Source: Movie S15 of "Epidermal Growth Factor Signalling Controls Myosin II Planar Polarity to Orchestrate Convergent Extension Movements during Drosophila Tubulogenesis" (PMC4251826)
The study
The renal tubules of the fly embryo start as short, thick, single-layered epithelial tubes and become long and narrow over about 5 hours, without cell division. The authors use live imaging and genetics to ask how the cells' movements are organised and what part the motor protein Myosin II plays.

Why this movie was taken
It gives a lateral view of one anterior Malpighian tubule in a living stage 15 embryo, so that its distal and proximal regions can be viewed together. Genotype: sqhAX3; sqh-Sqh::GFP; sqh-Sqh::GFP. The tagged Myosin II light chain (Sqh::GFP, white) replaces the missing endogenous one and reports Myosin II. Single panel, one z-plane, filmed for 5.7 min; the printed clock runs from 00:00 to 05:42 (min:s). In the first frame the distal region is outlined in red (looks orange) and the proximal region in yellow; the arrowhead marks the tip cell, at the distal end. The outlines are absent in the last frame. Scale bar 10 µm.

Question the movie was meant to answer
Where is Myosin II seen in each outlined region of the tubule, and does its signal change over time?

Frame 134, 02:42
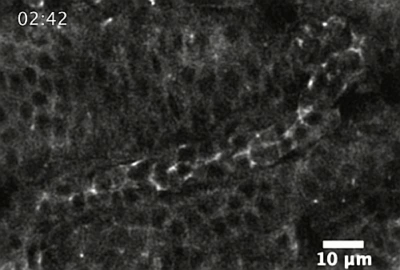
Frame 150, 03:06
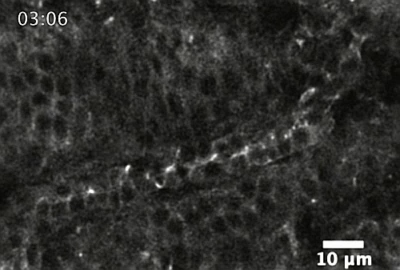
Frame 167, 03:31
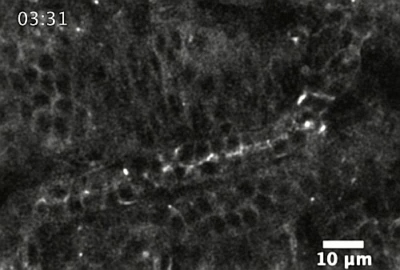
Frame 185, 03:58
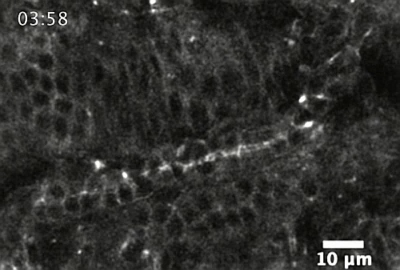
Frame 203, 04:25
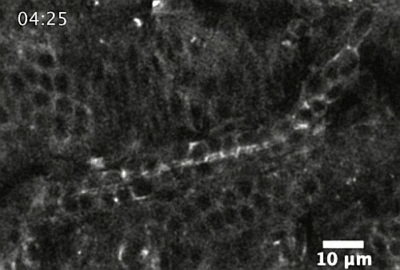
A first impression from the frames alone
A long-lived basal Myosin II pool travels away from the tip and inward until it meets the lumenal line. Seen: the outer streak at about 02:25 rounds up by about 03:06. It stays compact and shifts roughly 5 µm away from the tip and toward the lumen by about 03:58. It then touches the end of the lumenal line by 04:51. It lasts over two minutes, while most basal pools last 30-80 s. Inference: one pool may move along a lateral cortex from basal to apical, or a shrinking lateral face may carry it inward, which would link the two Myosin II pools. Alternatives are tubule rotation through the single plane, or a chain of successive pulses.

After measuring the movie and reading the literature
Outer myosin pool slides backward and inward
In one cell of a growing fly kidney tubule, a patch of the motor protein myosin on the outer side slides away from the tube's tip, joins a second patch, and comes to lie about two micrometres nearer the central channel, but a single image plane cannot show whether it really moved inward or the tube rolled.

Depth could not be tested: S15 has one plane and no membrane marker, and Figs S2 and S3 were left unopened when the calls ran out. The full sequence was seen in 1 of 8 outer pools examined, an inward shift in 3 of 8.

The first reader saw an outer myosin streak become a spot, move away from the tip and inward, and touch the lumenal line. The track is unbroken: 5.0 um away from the tip and 2.1 um inward in 93 s, lasting about 194 s. That length is ordinary here: the paper gives pulses of 0.9-4.1 min.

The path has three parts. First (f124-148, about 36 s), the streak shortens and slides along the outer margin. Lumenal foci on both sides move much less, so about 3.4 um is the pool's own. A second spot brightens in place on what looks like a lateral boundary, and the two fuse by f150. This fits the paper's account of spots moving to the proximal cortex.

Second (f150-195), the spot keeps its place along the tubule but its height above the line joining two lumenal foci falls from about 3 to 0.8 um. Apparent backward motion here is the distal tubule sliding while its surroundings stay still. The lumen also moves outward, so the approach is shared.

Third (f200-220), signal fills the 4-5 um gap between the spot and the nearest lumenal focus, its weakest point rising from 42 to 106 grey levels and back to 45 by f235. The spot is then drifting slightly outward. Delivery of basal motors to the apical side is not shown.

Several measurements go against movement within the cell. A nucleus beside the spot jumps outward by 1.5-2.25 um as the inward phase begins, as rolling would give. Among the 25 longest tracks, shifts of 1 um or more are as common upward (7) as downward (7). A second S15 focus sinks about 2.4 um, uncorrected for drift, while fading, after first moving toward the tip. In S11, one pool of two passes from the outer face of an unmarked cell to its interface with a marked neighbour; corrected by the pool that stayed basal, its inward shift is about 2.6 um, not 4.8.

The paper shows a still from that S11 event as a basal pulse and says deeper apical regions could not be imaged reliably. The nearest opened paper beyond it reports lateral-apical exchange in Ciona. What remains is a small lead from few events: slide and fusion seen, movement in depth and cause untested.

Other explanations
1. Rolling or focus change through a fixed plane: explains the inward phase, the nucleus jump and new outlines after f190; less well the fast f124-148 slide relative to lumenal foci on both sides and the fusion. About 40% for the inward phase; not excluded.
2. Whole-tubule drift: real; explains nearly all backward motion after f145, not the earlier 3.4 um nor the fall in height. About 5% as the full account.
3. Chain of pulses: partly true, since a second pool grows in place, but the first peak can be followed into the fusion. About 15% as a pure hand-over.
4. Delivery of basal motors to the lumenal pool: the pool is moving slightly outward at contact and the gap fills in place. About 5%; not shown.
5. Passive carrying by a shrinking lateral face: compatible with the lumen also moving outward; untested. May act together with the best reading.

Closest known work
Nearest opened: PMC4251826 (source), same tissue and movie; it already reports spots moving to the proximal cortex and pulses of this length. Left as possibly new: fusion of two pools and an inward shift (3 of 8 pools). PMC13630385 (Ciona siphon; opened, abstract and introduction passages): actomyosin redistributes between lateral and apical domains; same kind of exchange, but over developmental stages in an invaginating epithelium. Not opened, abstract only: PMC13042197 (ascidian notochord preprint): basal bundles contract inward and carry basal membrane to the lumen; different organ and ring geometry. PMC5680339 (fly neuroblast): cortical myosin flows in dividing cells. PMC5865161 (follicle cells): ROCK flow in the basal plane.

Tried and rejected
First registration failed on an unsupported argument; rerun. Dark-gap distance as a depth measure was unusable: its minimum jumps from 13 to 4.5 px between f132 and f138. Nucleus tracking is ambiguous at f142-152. Automatic linking can join neighbours: track f103-240, apparently 7.6 um down, is by eye a streak rounding up and then a new crescent. Outer foci in a check stayed at the margin. S14 gave no clear case. In S11 the uncorrected 4.8 um inward shift was cut to about 2.6 um after subtracting the pool that stayed basal.

